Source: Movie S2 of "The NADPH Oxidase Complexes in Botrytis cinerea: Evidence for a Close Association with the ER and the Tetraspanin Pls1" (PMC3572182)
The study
The authors delete genes for components of the fungal NADPH oxidase (Nox) complexes, which generate reactive oxygen species, and for the tetraspanin BcPls1. They compare the mutants' development and plant infection, and tag the proteins with GFP to see where they are in the cell.

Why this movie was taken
It is part of the localization work on BcNoxR, the regulatory subunit of the complexes. The strain is wild-type B05.10 carrying a gfp-bcnoxR fusion; green is GFP-BcNoxR. Conidia germinated in Gamborg B5 medium with 2% glucose were imaged by confocal laser scanning microscopy 12 h after inoculation. Left panel: GFP fluorescence. Right panel: the same field, apparently in transmitted light (not stated). The printed clock runs from 00:00 to 27:45 min over 112 frames, so about 15 s per frame if evenly spaced. No scale bar is shown.

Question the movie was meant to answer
Where in the hypha is BcNoxR found, and does its distribution change over time?

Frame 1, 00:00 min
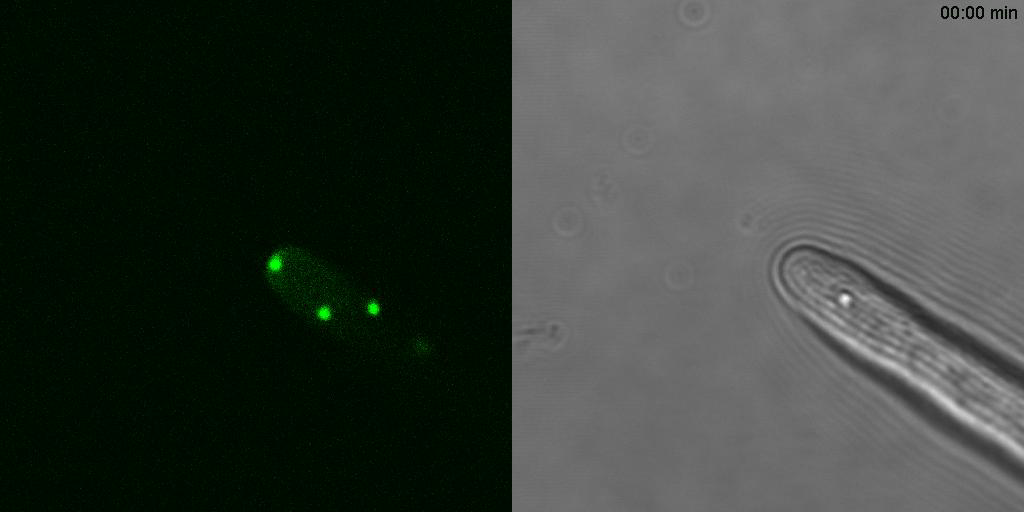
This is the growing end of a *Botrytis cinerea* hypha, a walled tube that normally extends only at its tip, where secretory vesicles carried along the cytoskeleton deliver membrane and wall-building enzymes. Nox complexes pass electrons from NADPH across a membrane to oxygen, making superoxide. In fungi and animals generally, the catalytic subunit sits in the membrane, while the regulator, NoxR here (p67phox in animals), is a soluble protein recruited with the GTPase Rac to switch it on. Where BcNoxR gathers may therefore mark where complexes can assemble, although GFP reports the protein's position, not ROS production.

At the start, BcNoxR is mostly concentrated in a few discrete puncta above a weak cytoplasmic pool. One sits at the extreme apex, just inside the wall; two lie behind it near opposite flanks, and a fainter one farther back is probably out of focus. The bright granule in the transmitted view has no matching GFP spot, so it is a different structure. The puncta could be protein assemblies at the cortex or BcNoxR on vesicles or other organelles; one frame cannot separate these. The rounded, intact tip looks healthy, but growth is not yet shown. The movie will test whether the apical spot stays with the tip and whether the others travel.

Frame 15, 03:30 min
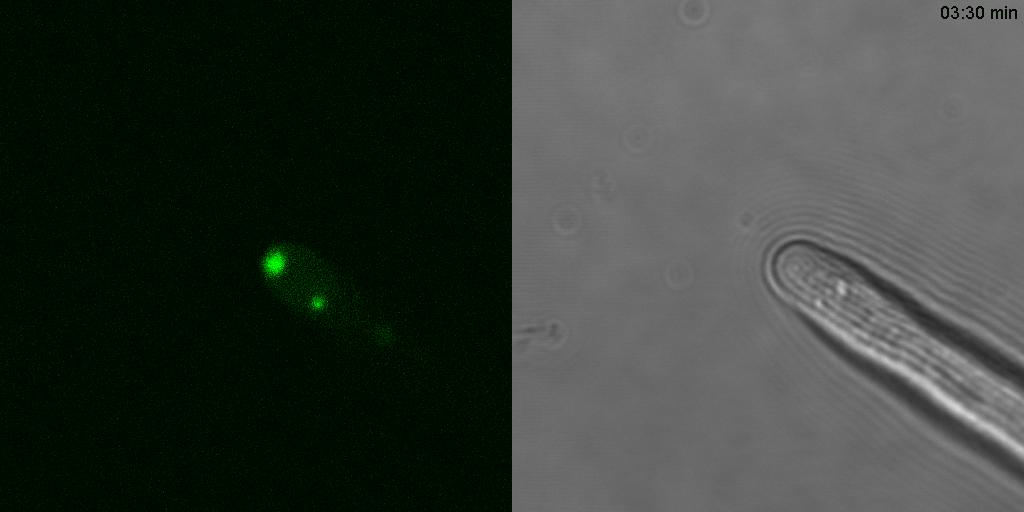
BcNoxR is mobile within the tip, and one punctum carries it to the apex. The spot near one flank creeps forward, runs about half a hyphal width between 01:15 and 01:45, then nearly stalls beside its slower, inward-shifting neighbour. At 03:15 it has jumped nearly another half width in 15 s and lies right beside the apical patch. That stop-and-go motion suggests cytoskeletal transport, probably on a vesicle or endosome, rather than simple cytoplasmic flow, though neither tracks nor membranes are labelled.

Meanwhile the original apical punctum loosens into a patch with about half its earlier signal and a faint crescent along the apex. At 03:30 the traveller and this patch have become one larger, brighter apical body, whose signal roughly equals the two added together. Delivery to the tip fits this exchange much better than loss from the focal plane. Whether the two fused or only packed together cannot be resolved.

The faint rear spot also ends closer to the tip. The tip wall advances only about a tenth of a hyphal width, so apical BcNoxR may be dynamically replenished during slow growth.

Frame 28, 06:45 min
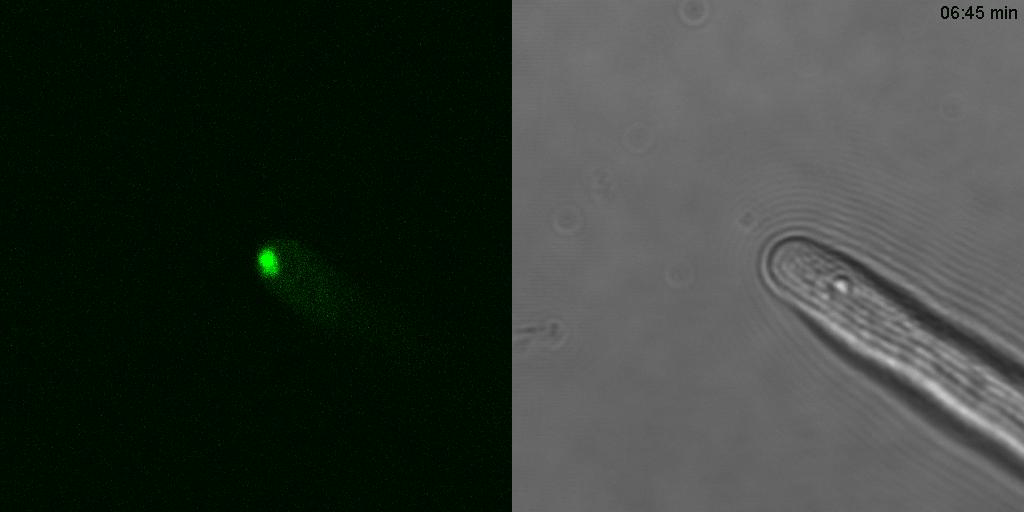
A second BcNoxR punctum now travels to the apex and joins the signal there, strengthening the earlier evidence for delivery. The subapical spot left behind lingers until about 04:45, then moves inward and forward. It is clearly separate at 05:45, and by 06:00 it is gone while the apical signal has enlarged to roughly the sum of the two, so arrival explains the change better than loss of focus. From 06:15 to 06:45 the apical mass is elongated, with its long axis swinging, as if two bodies were touching. This could be partial fusion, docking or close clustering below the optical resolution.

The pause followed by directed movement again fits cytoskeletal transport. It also resembles the satellite Spitzenkörper of other fungi, vesicle clusters that form behind the tip and merge with the main one, although nothing here marks vesicles. The spot's dimming and rebrightening may be focus drift.

The apical pool itself rearranges: a fainter lobe beside it at 04:00 is gone by 04:30. The faint rear spot is also lost, with no visible path to the apex. The tip advances only slightly, so BcNoxR redistributes much faster than the hypha grows.

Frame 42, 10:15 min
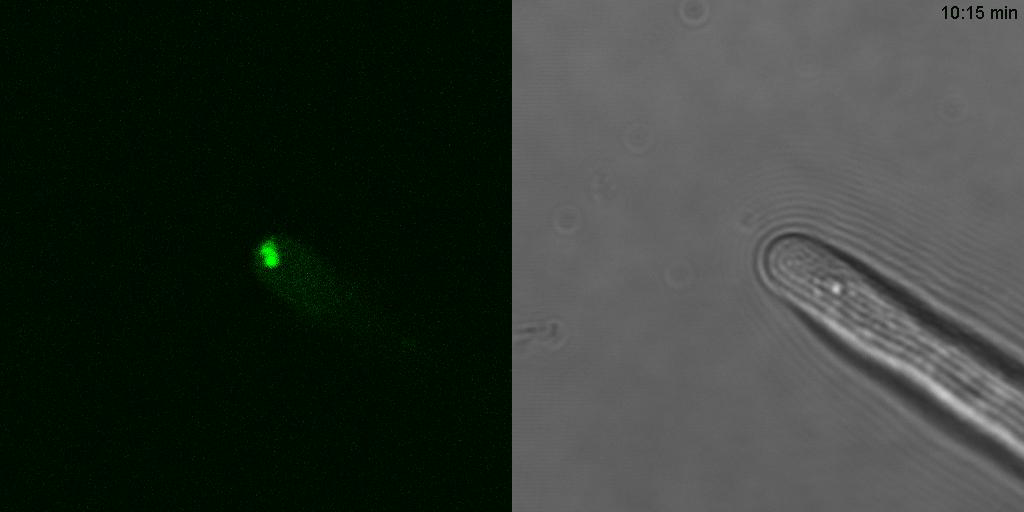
BcNoxR is now held almost entirely in one restless apical cluster. No separate punctum is seen behind it, so the changes here look like rearrangement of protein already at the tip rather than new deliveries.

At 07:45 the cluster resolves into two touching bodies lying side by side across the dome. From 08:30 to 09:15 one stays bright against the apical wall while the other is a weaker, blurred lobe extending inward, probably because it turns partly out of the focal plane. Between 09:15 and 09:45 the cluster shifts toward one flank, and by 10:15 it is again two touching bodies, set slightly behind the wall with weakly labelled cytoplasm ahead. The axis through the pair changes repeatedly, so a tumbling pair explains the shape changes well. This weakens the fusion reading of the earlier arrival: the two bodies may only have docked, although merging and splitting remain possible.

In other fungi the Spitzenkörper also wanders, and its position biases growth direction. BcNoxR may be associated with such a vesicle-rich region, but the tip advances only slightly and shows no clear turn, so any steering role is a guess.

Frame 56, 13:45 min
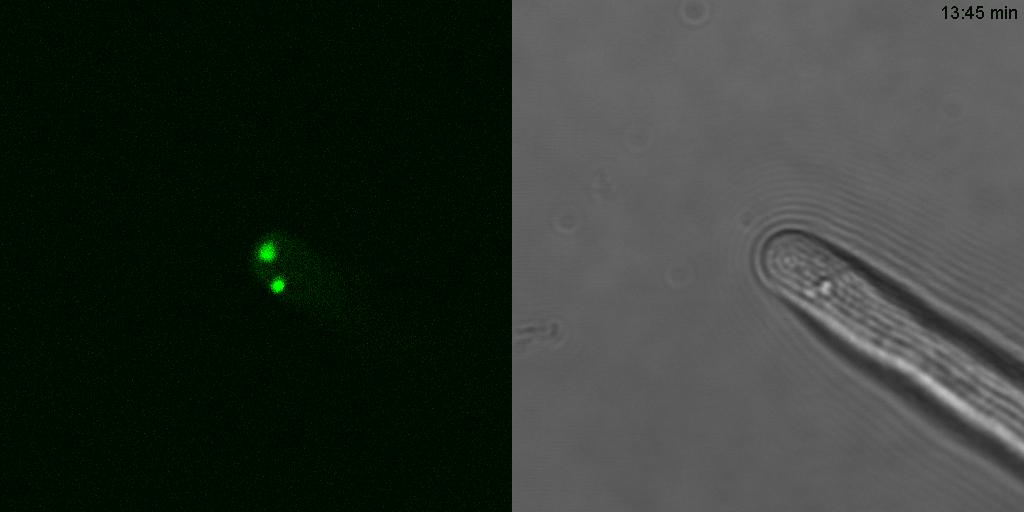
BcNoxR again occupies an apical body and a separate subapical punctum that moves toward it, so the tip appears to go through repeated rounds of clustering and arrival. The touching pair overlaps more closely at 10:45 and is one compact body by 11:00. Its total signal falls by about a quarter, and the remaining body is no larger than a single one. That suggests one partner left the focal plane or now lies above the other, rather than a merger, although clipping of the brightest signal makes this uncertain.

At 12:30 a faint, blurred spot appears behind the tip near the opposite flank. By 13:00 it is sharp and bright in nearly the same place, which suggests an existing structure entering focus, though rapid recruitment of BcNoxR from the cytoplasm could look similar. It could even be the lost partner of the pair.

The spot then moves forward noticeably faster, covering about a third of a hyphal width between 13:15 and 13:45 and closing part of the gap to the apical body. This pause and run repeats the earlier behaviour and again favours cytoskeletal transport. Granules in the transmitted view also shift tipward without matching the GFP spots, so other organelles are moving too. The tip itself hardly advances.

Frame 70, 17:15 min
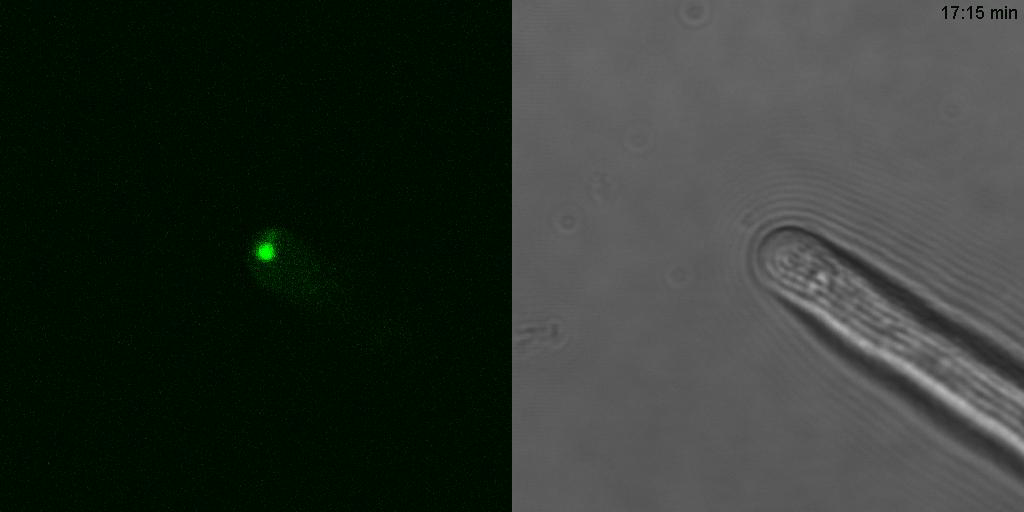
The apical BcNoxR body takes in or docks with another punctum, the third arrival at this tip. The subapical punctum narrows the gap by 14:15, touches the apical body at 14:30 and by 14:45 only one compact body remains, near the apical wall. That body is brighter than the apical body was at 13:45, as expected if protein was added, but its signal is only about three quarters of the two combined. Part of the arriving body may therefore lie above or below the focal plane, and clipping of the brightest signal could also hide some of it. Fusion is possible but not shown, and the earlier cluster later became a pair again, so the union may be reversible.

After the arrival no new sharp punctum appears behind the body, which stays compact for more than two minutes. It still wanders: between 15:15 and 17:00 it moves about a fifth of a hyphal width across the dome and returns. At 17:15 a faint patch of BcNoxR lies beside it along the apical dome, perhaps a little protein spreading at the cortex or an out-of-focus structure. The tip barely advances, so clustering at the apex does not by itself produce fast growth.

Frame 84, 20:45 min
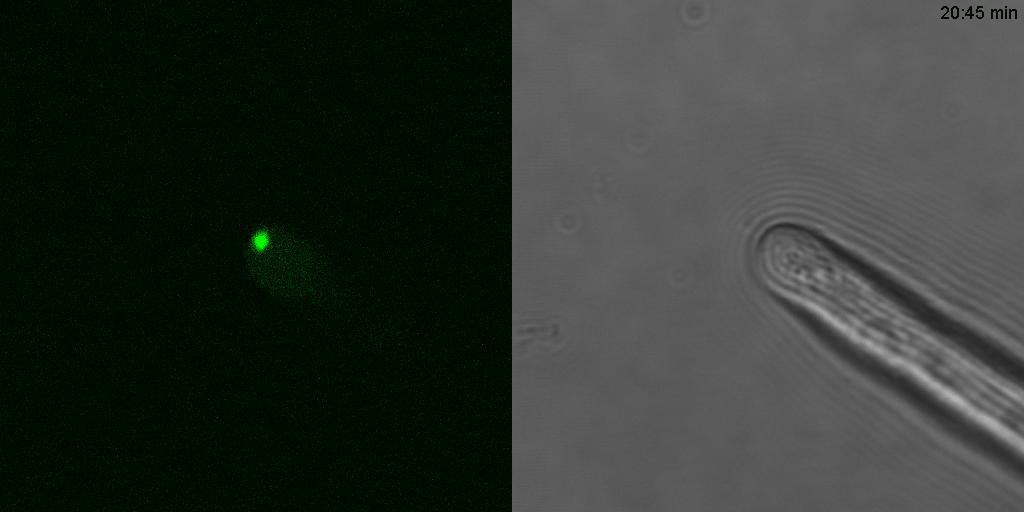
The main BcNoxR body at the apex now gains and loses a small companion, so exchange at the tip may run in both directions. Between 17:45 and 18:30 the main body moves along the dome toward one flank, roughly where the faint patch lay, and then mostly stays there, close to the wall.

At 18:45 a weak lobe is attached to the rear side of the main body. By 19:00 a faint spot lies just behind it, which sharpens by 19:30, touches the body again at 19:45 and is separate at 20:00 and 20:15. It has no visible approach path from farther back. Budding from the main body fits the lobe that comes first, but a partner tumbling through the focal plane would look much the same. Puncta near the apex therefore need not all be transported from the rear.

At 20:30 the companion touches the main body, and by 20:45 it is gone and the body is slightly elongated. This is a rejoining, by merging or by tucking in above or below. Farther back, a very faint, nearly stationary speck of BcNoxR persists near the opposite flank, probably a punctum out of focus. The tip still advances only slightly, so this turnover runs alongside slow growth.

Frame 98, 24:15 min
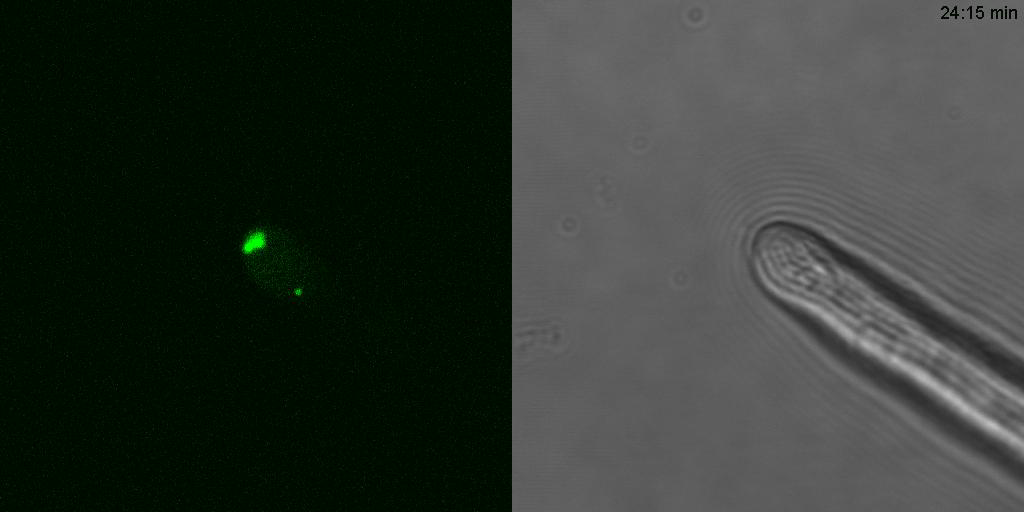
A further BcNoxR punctum joins the apical pool. The main body is two-lobed at 22:30, compact at 23:00 and looser from 23:15. At 23:30 a diffuse patch appears at one flank just behind the dome, and by 23:45 it has sharpened into a separate bright body. The main body keeps the same total signal meanwhile, so the newcomer did not split from it; it probably rose into the focal plane. At 24:00 the two are joined, and by 24:15 one elongated mass lies along the apical dome carrying at least their combined signal. The elongated shape favours docking or partial merging over complete mixing.

A small punctum behind the tip, unlike the earlier travellers, does not head straight for the apex. The faint speck seen there before becomes sharper at 22:30, when the focus also shifts slightly, so it probably did not form then. Between 22:45 and 23:00 it moves back about a quarter of a hyphal width, then brightens and barely moves. If it is one structure, it briefly moved away from the tip, as early endosomes, which travel both ways along microtubules, do in other fungi (PMC4148197), though its identity is unknown. The tip advances only slightly, so BcNoxR exchange still far outpaces growth.

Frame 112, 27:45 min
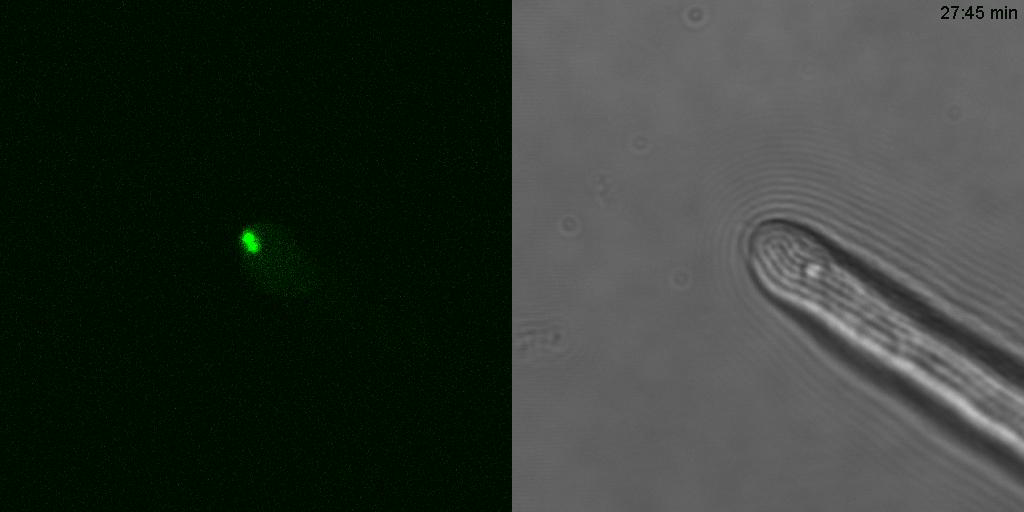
The apical BcNoxR cluster behaves like two bodies that stay bound together without obviously mixing. The elongated mass resolves into two unequal, touching bodies at 24:45, is a shorter single mass slightly behind the wall at 25:30, a clear pair from 26:00 to 26:45, compact by 27:15 to 27:30 and elongated or paired again at 27:45. Its long axis lies across the dome at first, near the hyphal axis at 24:45 to 25:15, oblique around 26:15 to 26:30 and closer to the hyphal axis again at the end. The pair therefore probably turns back and forth, with one body sometimes hidden above the other; repeated fusion and fission remains possible. The compact bodies left by earlier arrivals may likewise include stacked pairs.

The rear punctum now runs to the tip. After hovering until 24:45 it covers about a third of a hyphal width by 25:00 and nearly half a width more by 25:15, when it lies blurred just behind the pair. By 25:30 it is gone. It probably reached the cluster, but it is small and leaving focus, and no rise in apical signal confirms its arrival.

Across the movie, BcNoxR is concentrated at the apex, with mobile subapical puncta and a weak cytoplasmic pool. It redistributes within tens of seconds while the tip advances little more than half a hyphal width. This fits vesicle-associated protein, but neither vesicle identity nor Nox activity is shown.

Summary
NoxR-type regulators are known to activate membrane-bound Nox catalytic subunits together with Rac, so their location may suggest where complexes could assemble. That link is not secure: in *Neurospora* the NoxR homologue is present at the growing tip but does not clearly overlap NOX-1 in growing hyphae (PMC6702951). In this hyphal tip, BcNoxR is concentrated in a few mobile puncta above a weak cytoplasmic pool. At 00:00 one lies at the apex and others lie behind it. Separate puncta join the apical signal at about 03:30, 06:00, 14:30 to 14:45 and 24:00, and a smaller one probably follows at about 25:30. At the first two arrivals and at 24:00 the apical signal rises to about the sum of the two bodies, or slightly more. Pauses and directed runs, up to nearly half a hyphal width in 15 s, favour cytoskeletal transport, probably on vesicles or endosomes. The apical cluster also rearranges: a pair at 07:45 and 10:15, a compact body by 11:00, a body with a transient companion from 18:45 to 20:30, and alternating paired and compact forms from 24:45 to 27:45. Stacked or docked bodies could explain this as well as fusion and fission. Meanwhile the tip advances only a little more than half a hyphal width, so BcNoxR redistributes much faster than the hypha extends.

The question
BcNoxR is found mainly in discrete puncta at or just behind the hyphal apex, with little in the cytoplasm, and its distribution does change over time. The movie answers this clearly for this one tip: 00:00 shows apical and subapical puncta, 06:45 a single apical mass, 13:45 two separate bodies, 20:45 one compact body and 27:45 a touching pair. Transport to the apex is well supported by approaches followed to within 15 s of joining, including visible contact at 14:30. What happens after contact is not settled, because a single focal plane lets bodies overlap or drop out of view. The movie does not identify the labelled structures, show older hyphal regions or measure Nox activity.

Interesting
First, the apical pair repeatedly appears joined and then distinct, most clearly around 07:45 and from 24:45 to 27:45, with its long axis swinging back and forth. Two organelles or assemblies may be tethered without mixing. Confidence is moderate; fast three-dimensional imaging and photoconversion of one body would separate tethering from fusion.

Second, puncta pause and then run tipward, and one steps back about a quarter of a hyphal width at 23:00 before running to the tip after 24:45. BcNoxR may ride early endosomes or a satellite vesicle cluster. Directed movement is fairly certain, the carrier is not. Co-imaging with FM4-64 and Rab5, and disrupting microtubules or actin separately, would test this. An untagged-protein control, such as immunolabelling, would exclude GFP-driven aggregation.

Third, BcNoxR stays apical while the tip grows slowly. Only about a third of the advance occurs by 06:45, and growth continues to the end without any obvious step at each arrival, so arrivals do not visibly drive extension. In the companion movie of the same fusion, a hypha with BcNoxR granules in its apical segment extends well over a hyphal width in 15 min, several times faster than here. Apical BcNoxR may therefore not depend on growth rate, though imaging stress may have slowed this hypha. Confidence is low from one tip; compare fast, slow and arrested hyphae under low light, with a ROS reporter.

